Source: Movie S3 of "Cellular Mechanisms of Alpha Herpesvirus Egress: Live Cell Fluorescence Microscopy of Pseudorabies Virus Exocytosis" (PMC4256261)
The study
The authors film pseudorabies virus (PRV) particles leaving living, non-polarized pig kidney epithelial cells (PK15) by TIRF microscopy, which lights only the few hundred nanometres next to the coverslip, and ask which cell proteins take part.

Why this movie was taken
To compare virus release with Rab GTPases, which regulate membrane traffic. Cells were transduced with adenovirus vectors expressing one mCherry-tagged Rab (red), infected about 18 h later with PRV 486, and imaged live 4.5-5 h after infection. PRV 486 carries gM-pHluorin (green), a viral envelope protein with a pH-sensitive tag: dim in acidic vesicles, bright at the neutral pH outside the cell. Capsids are not labelled. The clips appear to run one after another, with the Rab named on screen: Rab6a first, Rab11a last, and presumably Rab8a between. Frame interval and the scale of this file are not given; no clock or scale bar is seen in the frames supplied.

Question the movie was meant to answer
How, if at all, does each Rab signal relate in place and time to the green signal of virus particles?

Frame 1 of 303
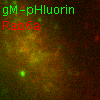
These kidney cells are several hours into PRV infection and are making and exporting virus through their own secretory machinery. From other work, herpesvirus capsids acquire their final envelope by budding into trans-Golgi or endosomal membranes, which leaves each particle inside a transport vesicle. Motors carry that vesicle outward, and its fusion with the plasma membrane frees the particle. Rab GTPases, when GTP-bound, sit on such vesicles and recruit motors, tethers and fusion factors; Rab6a typically marks Golgi-derived carriers heading for the surface. gM-pHluorin is quenched in an acidic vesicle lumen and brightens once fusion opens the lumen to neutral medium, so the clip can test whether Rab6a arrives with a particle and leaves at fusion.

At the start, one compact, intense gM spot stands out at the adherent surface, probably a particle already exposed to medium, although a neutral compartment is possible and, without a capsid label, so is a capsid-free light particle. No distinct Rab6a spot coincides with it. Rab6a is mostly a diffuse haze, probably cytosolic protein plus out-of-focus membranes, with a few faint patches. Weaker gM spots nearby may be partly quenched or deeper carriers. The broad overlap of the two hazes does not show shared vesicles, and a single frame cannot show when the bright spot was released.

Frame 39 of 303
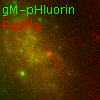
A Rab6a-coated carrier has probably come down from deeper cytoplasm to the adherent membrane. An intense Rab6a spot is absent at frame 7 and present by frame 14; it shifts a short way outward by frame 20, then barely moves through frame 39. That fits delivery along a track followed by tethering, although Rab6a could also have been recruited to a membrane already there. The spot has no matching gM signal and no gM flash occurs, so no virus release is seen here. It may be a virus-free secretory carrier, or it may hold a particle whose pHluorin is still acid-quenched; a later gM flash at this spot would favour the second.

A weaker Rab6a patch also appears by frame 14, just beside the bright gM particle, and stays. Because gM was already bright, this patch is not evidence for Rab6a delivering that particle; it may be a neighbouring vesicle. The persistence of the gM spot fits a released particle held under the cell.

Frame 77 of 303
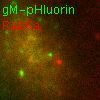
The tethered Rab6a carrier probably fused with the plasma membrane and exposed a virus particle. Rab6a dominates the spot through frame 51; gM begins to rise at the same place at frame 52 and is near full strength at 53, while most Rab6a is still there. Rab6a then fades, to about half by frame 57 and little by 61. This supports the earlier idea of a particle hidden in an acidic lumen: fusion lets in neutral medium and unquenches pHluorin, while Rab6a disperses from the merged membrane, perhaps helped by GTP hydrolysis. The gM spot then stays put, as expected of a particle trapped under the cell. Neutralization without fusion remains possible, and a capsid-free light particle cannot be excluded.

A separate Rab6a spot emerges just peripherally by frame 71, probably another carrier, still without a gM flash. The Rab6a patch beside the older gM particle first strengthens and presses against it, around frames 52-63, then falls away. The particle shifts slightly toward the patch and lengthens, but its gM grows only slowly and by about a fifth, with no jump like that of the first carrier. A moving or turning particle, or two close ones, explains this better than a second release, although a dim release would be hard to see beside so bright a spot.

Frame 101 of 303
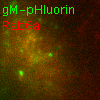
The second Rab6a carrier left the adherent surface, or shed its Rab6a, without exposing detectable gM. Its compact, bright spot at frame 77 is only a weak, broader patch by frame 81 and is almost gone by frame 85, and no gM spot replaces it. It may have been a virus-free secretory carrier that fused, its Rab6a scattering from the merged membrane; the brief broadening would also fit a carrier withdrawing deeper, beyond the TIRF field. Loss of Rab6a alone therefore does not report virus release; the first carrier was informative because gM brightened as Rab6a faded.

The gM spot left by that first carrier stays compact and fixed through frame 101, without regaining a clear Rab6a coat. gM freed into the plasma membrane would be expected to spread sideways, so this persistence favours gM held in a particle's envelope. The older, elongated gM spot also stays, with only faint Rab6a beside it, so a second release there remains unproven.

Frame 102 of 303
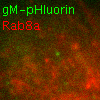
This is now a different cell, expressing Rab8a, so the change from the last frame is a change of clip and not a response of the Rab6a cell. In other cells, Rab8a acts on late secretory and recycling carriers, often tubular ones, and helps them dock and fuse through partners such as the exocyst and myosin V. It could therefore work on the same virus carriers as Rab6a, or after it.

Here Rab8a labels broad patches and short elongated streaks, probably tubular or clustered membranes near the adherent surface, plus one compact spot that may be a single carrier. One modest gM spot lies a short distance from that carrier, with no distinct Rab8a on it. This gM could be an already exposed particle or a partly quenched one. The carrier shows no gM, but an acidic lumen would hide a particle, so the test is whether gM later brightens there as Rab8a fades.

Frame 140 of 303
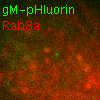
A second Rab8a carrier has reached the adherent membrane and probably tethered there. It is absent at frame 108, faint by frame 115, then strengthens until about frame 130 and barely moves through frame 140, near the gM spot and the first carrier. Gradual brightening in place fits a vesicle settling closer to the membrane, or recruiting more Rab8a once docked. Around frames 119-123 a faint Rab8a streak runs from it toward the cell margin, perhaps a short tubule or another carrier passing. Compared with the first carrier, it has a slight gM component, perhaps a partly quenched particle in its lumen, although background gM haze could also add this.

The first carrier stays fixed and Rab8a-positive with no gM rise, so it has not visibly released virus; docking can evidently outlast this interval. The gM spot to one side of the two carriers also holds its place without gaining Rab8a, as expected of an already released particle. Elsewhere, a larger Rab8a membrane creeps away from the cell margin toward the Rab8a-rich region, and other compact Rab8a spots emerge, showing that traffic remains active without a clear gM flash.

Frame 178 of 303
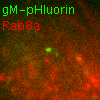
The second Rab8a carrier probably fused with the plasma membrane and exposed a virus particle, as the Rab6a carrier appeared to do in the other cell. It stays docked and Rab8a-rich through frame 164, apart from a slight shift, then gM starts to rise at frame 165 and is at full strength by 167, with most Rab8a still present. Rab8a then drains away: about half is left at frame 170, a third at 172 and almost none above the surroundings by 178. After that long dwell the gM switch is abrupt and the Rab8a loss slower, which fits a tethered vesicle whose acidic lumen suddenly meets neutral medium, unquenching pHluorin, before Rab8a disperses from the merged membrane. The nearby gM spot stays dim, so the jump is local.

The gM spot then holds its place through frame 178, suggesting a particle trapped under the cell. The first Rab8a carrier remains docked without gM, so Rab8a and docking do not themselves trigger release. Rab8a and Rab6a may share these carriers, but separate cells cannot prove it; neutralization before fusion and a light particle also remain possible.

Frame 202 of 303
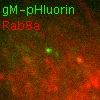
The probable release has ended in a stable state: the exposed gM particle stays compact, almost stationary and without a renewed Rab8a coat through frame 202. As in the Rab6a cell, this favours gM held in a viral envelope under the cell over gM spreading freely into the plasma membrane. The lack of re-coating also suggests that Rab8a acts before or during fusion, and gives no sign of prompt re-uptake into a Rab8a compartment.

The compact Rab8a carrier nearest this particle remains docked without a gM flash, so a neighbouring fusion did not visibly set it off; each carrier probably needs its own fusion machinery to engage. The larger Rab8a membrane has stopped creeping: it stays compact, nearly still and about equally Rab8a-rich, as a membrane that has itself tethered would. Its weak gM component is not a clear rise and does not indicate release.

Diffuse Rab8a patches slowly rearrange into a faint streak, probably membranes shifting within or just above the TIRF layer.

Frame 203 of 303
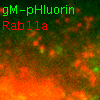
This is a third cell, expressing Rab11a, so the change is a new clip and not a response of the Rab8a cell. In other cells, Rab11a works on recycling endosomes, recruiting FIP adaptors, myosin V and the exocyst, and can activate Rab8 through Rabin8. It could therefore share virus carriers with Rab8a or act before it.

Here Rab11a marks many compact carriers scattered toward the probable cell margin, plus a dense mass farther in, probably crowded recycling membranes, although overexpression may enlarge it. The most intense gM spot sits beside a Rab11a cluster without its own distinct Rab11a coat, as an already exposed particle would. A weaker gM spot abuts one Rab11a carrier and has some Rab11a signal; it may be a partly quenched particle, or a neighbour blurred into it. If the two channels were recorded in turn, a moving vesicle would also look offset. Only a later gM rise at a Rab11a spot would indicate release.

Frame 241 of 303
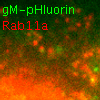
A Rab11a-bearing carrier may have begun releasing a particle, at the adherent membrane within the elongated Rab11a cluster near the already exposed gM spot. The cluster is Rab11a-rich without distinct gM through frame 225. gM then rises in two steps, a partial one at frames 226-228 and a second at 234 that makes a compact, intense core, persisting at frame 241. No gM spot is seen travelling in, so this rise in place fits fusion admitting neutral medium and unquenching pHluorin. The pause of several frames between steps could mean partial neutralization before full opening, or two particles, or one particle settling closer to the coverslip. Rab11a still surrounds the core, so it has not cleared as Rab6a and Rab8a did; neighbouring Rab11a membranes may blur over the site.

By frame 235 a Rab11a streak links this site to the adjacent cluster, perhaps a recycling tubule or aligned carriers. Elsewhere, the weak gM spot stays beside its Rab11a carrier without brightening. That persistent offset, with both nearly stationary, argues against a motion artefact and favours two neighbouring structures.

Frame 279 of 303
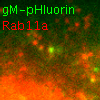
A docked Rab11a carrier has probably just fused and exposed a virus particle, which is the clearest release in this cell. The carrier, in the short row of carriers between the dense Rab11a mass and the cell margin, stays Rab11a-rich and almost still, without distinct gM, through frame 275. At frame 276, within a single frame, intense gM fills the same place. Rab11a is barely reduced at that moment, and at frame 279 roughly 60% of it still overlaps the particle, so gM brightens before Rab11a has cleared, the order seen with Rab6a and Rab8a. The diffuse gM patch beside it stays weak and in place, so it did not simply move in. The neighbouring carriers do not flash, again pointing to fusion one carrier at a time. Neutralization before fusion is still possible.

At the earlier site, the gM core persists while Rab11a becomes concentrated to one side and the linking streak breaks up by frame 254. This favours neighbouring Rab11a membranes over a lasting coat. Another Rab11a cluster nearby disperses without a gM flash, probably by rearranging or withdrawing from the TIRF layer.

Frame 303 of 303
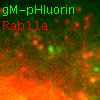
The release in the carrier row has probably run to completion: the fused membrane loses its Rab11a while the exposed particle stays behind. Rab11a at the site falls to about a third of its earlier level by frame 281 and is nearly gone by frame 287, whereas gM stays intense, compact and almost in place to the end. This supports fusion over neutralization alone, though Rab11a could also leave a neutralized vesicle. Neighbouring Rab11a carriers remain docked without a flash.

The earlier release call in the Rab11a cluster now looks less secure, because Rab11a there never clears. It shifts around the gM core and by frame 303 overlaps it, with gM less distinct although the exposed gM spot close by keeps its brightness, so bleaching is an unlikely cause. A neighbouring membrane may have moved over a released particle, or gM may still sit in a Rab11a compartment.

Across the three cells, each Rab was present on at least one carrier before gM brightened and dispersed over the frames that followed. All three may therefore act on virus exocytosis, but co-localization alone does not show that any is required.

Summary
PRV uses the kidney cell's secretory traffic to leave. From other work, each enveloped particle rides in an acidic vesicle whose Rab proteins recruit motors, tethers and fusion factors. Fusion opens the lumen to neutral medium and gM-pHluorin brightens. Times are frame numbers, because no frame interval is given.

In the Rab6a cell (1-101), a carrier appeared at frame 11, travelled a short way outward until about 22, then stayed nearly still. It brightened for gM at 52-53 as a probable fusion, and Rab6a had halved by about 57. In the Rab8a cell (102-202), a carrier docked from about 110-115, gained gM at 165-167 and had lost most Rab8a by 172. In the Rab11a cell (203-303), a carrier docked from the start flashed for gM at 276, and its Rab11a was nearly gone by 287.

Each exposed particle then stayed compact and almost in place. Other Rab8a and Rab11a carriers remained docked without a gM flash, and one Rab6a spot vanished without one, so not every Rab carrier visibly released virus.

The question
The movie answers this partly. In place, each Rab occupied the spot where gM later brightened, while most already exposed gM spots lacked a distinct Rab coat. In time, the Rab came first, was still mostly present when gM reached full brightness within one to three frames, then fell to about half some four or five frames later. This fits Rabs on the carrier until fusion and dispersing from the merged membrane afterwards. The study's companion clips with Rab3a, Rab27a, Rab5a or Rab7a (Movie S5) show gM flashes with no matching Rab spot beforehand, so the overlap is not simply what any tagged Rab gives.

A second gM rise in a Rab11a cluster (two steps, 226-234) is uncertain, because Rab11a never cleared there. Each clip is centred on its clear event, so the clips were probably chosen for it and say nothing about how often release involves each Rab. With one clear event per Rab, in separate overexpressing cells, the movie cannot show that the Rabs share one vesicle, act in order or are required. In neurons, PRV release was linked to Rab6a and Rab8a but not Rab11a (PMC11023632), so the Rab set may depend on cell type.

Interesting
1. The carriers waited long before gM rose: about 40 frames for Rab6a, about 55 for Rab8a and at least 73 for Rab11a. Neighbouring Rab8a and Rab11a carriers did not follow. A local priming step may limit exocytosis. Confidence is moderate; measure dwell times after depleting exocyst or SNARE proteins.

2. Exposed gM stayed compact, for example from 58 to 101 and from 172 to 202. Particles may be trapped beneath the cell or bound to its surface; released HSV-1 particles also stay attached and largely immobile (PMC11406995). Confidence is high that they persist, low about the cause. Label capsids, because in neurons about two thirds of released PRV particles lacked them (PMC11023632), and test heparinase; a brief acid wash should quench exposed gM reversibly.

3. In the Rab11a cluster, gM and Rab11a overlap at 303, well after gM rose. This could be a neutralized Rab11a compartment, recaptured gM or a neighbouring membrane. Confidence is low. Acid wash would separate exposed from enclosed gM, and correlative electron microscopy would show which membrane holds it.

